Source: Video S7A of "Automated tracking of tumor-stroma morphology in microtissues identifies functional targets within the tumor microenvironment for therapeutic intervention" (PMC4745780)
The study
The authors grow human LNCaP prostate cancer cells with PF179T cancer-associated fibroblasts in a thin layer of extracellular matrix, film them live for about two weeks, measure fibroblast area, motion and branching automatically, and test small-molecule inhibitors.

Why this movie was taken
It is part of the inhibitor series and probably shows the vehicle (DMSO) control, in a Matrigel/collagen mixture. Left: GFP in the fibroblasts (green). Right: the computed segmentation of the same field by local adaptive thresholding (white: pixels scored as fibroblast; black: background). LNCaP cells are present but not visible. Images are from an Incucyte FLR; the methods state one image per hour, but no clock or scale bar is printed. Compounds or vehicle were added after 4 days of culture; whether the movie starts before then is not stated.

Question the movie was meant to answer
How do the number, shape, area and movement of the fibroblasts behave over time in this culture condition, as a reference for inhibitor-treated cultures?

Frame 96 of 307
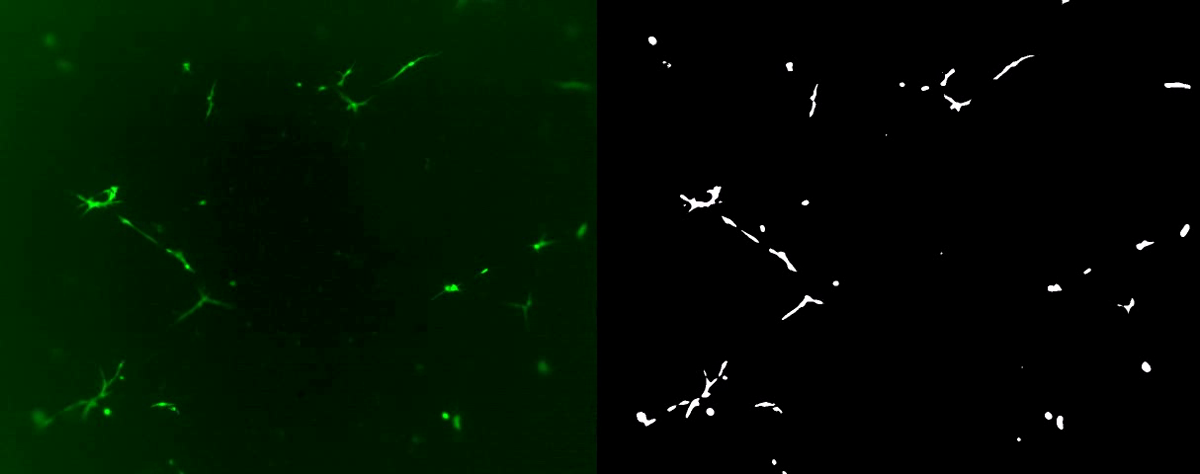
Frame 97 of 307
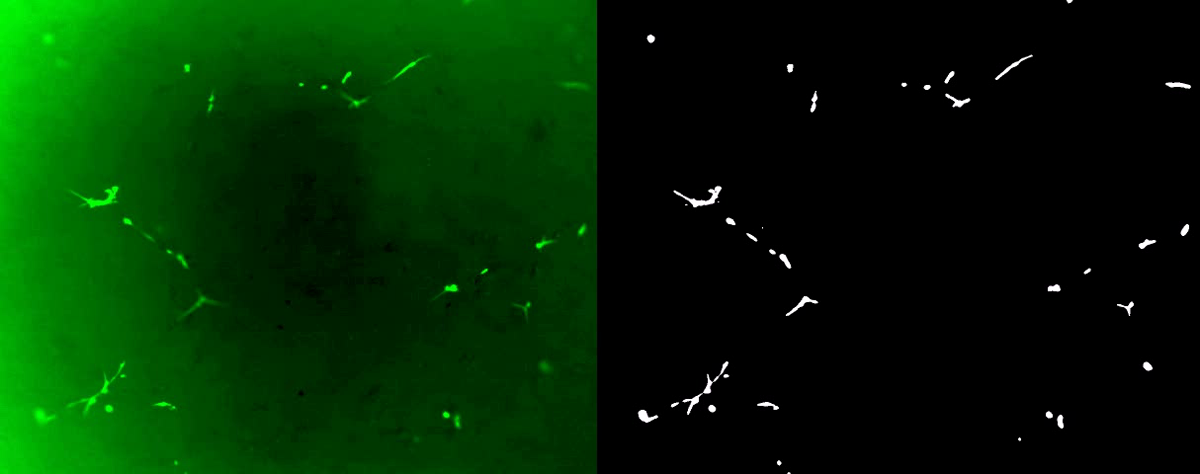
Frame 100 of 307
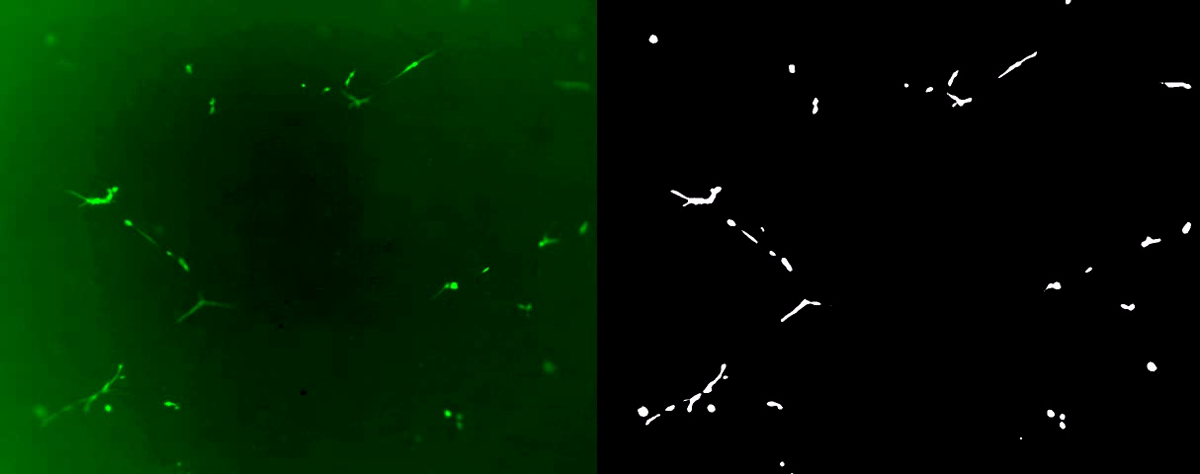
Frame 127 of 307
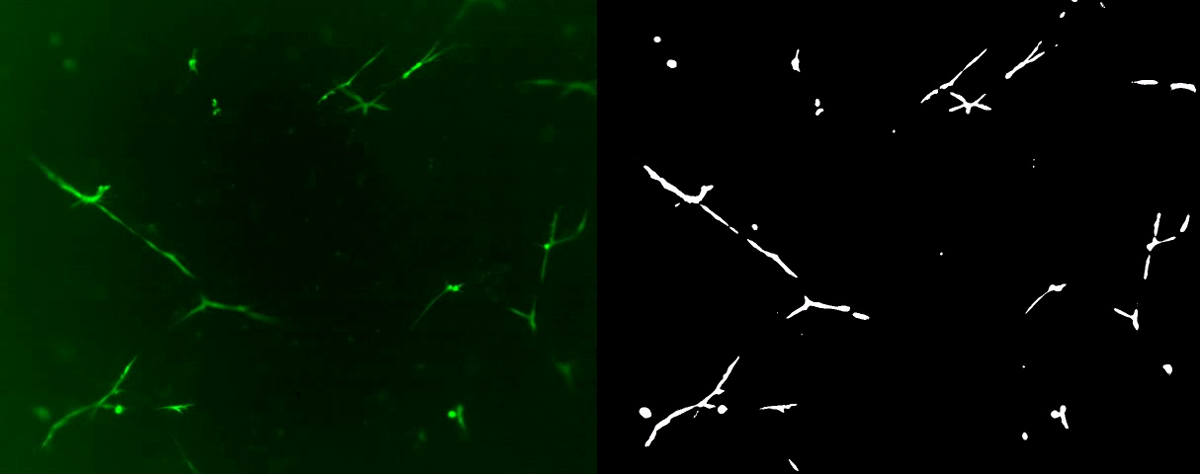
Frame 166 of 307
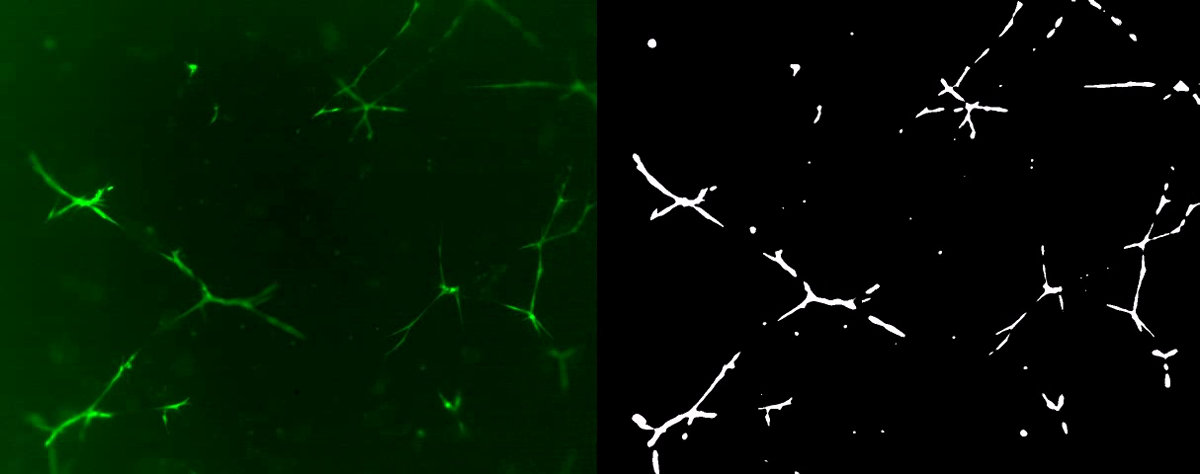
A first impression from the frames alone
The remnant drifts with the far-left cell and then partly back, like a passive marker of matrix strain. Seen, by eye in the close-ups: the remnant shifts toward the far-left side between about frames 96 and 214, then partly back by about frame 298. The far-left cell body makes a similar outward and return shift, while the small upper-left round cell shows little outward shift, so whole-field drift does not easily explain it. Inference: a non-spreading object should not crawl, so its path may report local gel deformation around the far-left cell. That would give a traction readout in a movie without beads. Selection of a centroid in a dim, blurred object is the main weakness.

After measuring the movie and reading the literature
A dim cell drifts with its fibroblast neighbours
A dim rounded fibroblast and one separate nearby speck both slid about 12 pixels toward a growing fibroblast chain, as if carried by the gel, but the wider field does not clearly point to fibroblasts at that time and most neighbours did not share the object's later partial return.

The first reader saw a dim rounded object beside the far-left fibroblast slide outward with it and partly return, and proposed that it reports gel strain.

The movement is real, for one object in one movie. It goes from x=159 (frame 96) to 146 (frame 214) and back to 153 (frame 298); the far-left body makes a similar excursion and the small round cell moves the other way at first. Slow drift began earlier, and about two thirds of the outward move falls between frames 96 and 114, from a background jump at frame 97 that is probably a medium change.

Is it passive transport by gel pulled toward fibroblasts? The test that would show this best came out against. At frames 94-136, specks across the field point toward fibroblasts in 22 of 31 cases, but a null that respects the smoothness of the field gives p=0.20; my earlier, weaker test had given p=0.010. The same strict test is positive in this movie at frames 60-94 (22 of 30) and, after removing affine change, at 214-262 (57 of 88, p=0.007), and null at 136-214. In other movies it is positive in one of two tested, before that movie's fibroblasts are lost, and null afterwards. The third movie could not be completed.

The local evidence is better but small. One separate speck about 34 px away moved almost identically (12.5 px), and others to the right moved less. Yet of four specks within 100 px, two moved left by over 2 px and one matched closely. I put transport by gel drawn toward the fibroblast chain at 55%. The far-left body is not singled out as the puller, since a chain cell beside the object slid 20 px the same way, and settling or handling effects remain possible because other movies show early fields of similar size.

The return does not look like simple recoil. None of seven neighbours matched it and two of seven moved right at all beyond 2 px. The object lies on a diffuse halo, probably an organoid, while a nearby arm moves right too. Local attachment is a guess. The size of the return changes with the reference used.

The paper already says that fibroblasts pull matrix and organoids; Figures 2, 5 and S9 do not measure displacement. The nearest opened paper, PMC6478854, shows passive bead dragging toward contracting fibroblasts. What is left is a modest, uncertain case of a known kind. Only displacement was seen; cause, force and passivity are untested. Beads and a contractility inhibitor would test them.

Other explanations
1. Whole-field drift or stabilisation error: rejected for the outward phase, since specks move in opposite directions at once (S187 -12, S284 +10 px raw-to-median at f94-136). It does affect the return size.
2. Medium-change swelling, temperature or refocus at f97: not excluded, about 25%. The fastest phase starts there (S187 steps 3.6 px between f96 and f98), and other movies have similar early fields. Against: motion continues to f136.
3. Drag by the adjacent chain cell or contact with it, without wider gel strain: about 15% as the main cause; the S187 match argues against it.
4. The remnant is alive and crawls: about 5%, because S187 copies it.
5. Centroid shift from refocus: blur does change, but 13 px is too much and S187 is sharp.
6. Global scale or focus change: the f214-262 field shrinks by 1.8% (affine fit), which could contribute to late motion.
7. Return caused by central arm or organoid: remnant 10-frame increments correlate 0.88 with the arm but 0.87 with S187, so correlation does not decide.

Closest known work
Nearest: PMC6478854 (opened, passages): contracting myofibroblasts deform collagen far from the cell, shown by marker beads, and passive bead dragging is separated from macrophage migration. Same: inert objects carried toward a contractile fibroblast. Differs: added beads, hours not days.
PMC2764386 (opened, passages): fibroblast protrusions pull collagen fibres toward the body; lower net movement later was reduced pulling, not reverse displacement.
PMC7854660 (opened, passages): bead-free displacement fields around spheroids from the fibres themselves.
PMC7192581, PMC4909212 (search abstracts only).
What is left: only the use of a dim rounded cell and endogenous specks in an archived low-resolution movie. Three literature searches plus one on cell fragments found no match, which is a limited search.

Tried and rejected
Shuffled-vector test of pull toward fibroblasts: replaced by flipped and shifted mask, which removed significance at f94-136 in the main movie. Under the shuffle test s011 and s012 were negative late (-0.59, -0.42 px) and s013, probably a FAK inhibitor, was positive late (+2.41), so drug effect and pull do not map simply; late masks in s011 and s012 include organoid debris. Under the strict test those late values are near zero (0.04, -0.01).
Node-remnant correlation: 0.66 (f96-214) and 0.97 (f214-298) in level but -0.03 and 0.62 in increments; distant objects correlate too (round 0.94/0.87, S284 0.90/0.72), so it is not specific.
Radial decay around the far-left cell: only f94-114 (rho -0.48, p=0.009); f136-165 is reversed (rho +0.47; near specks move away).
Rightward movers during the return do exist: 2 of 7 neighbours, one of them in an organoid halo (+9.6,+1.3), plus the more distant round cell, S176 and S212.
No result: a check (import error), a check (no output); a check stopped before s013.

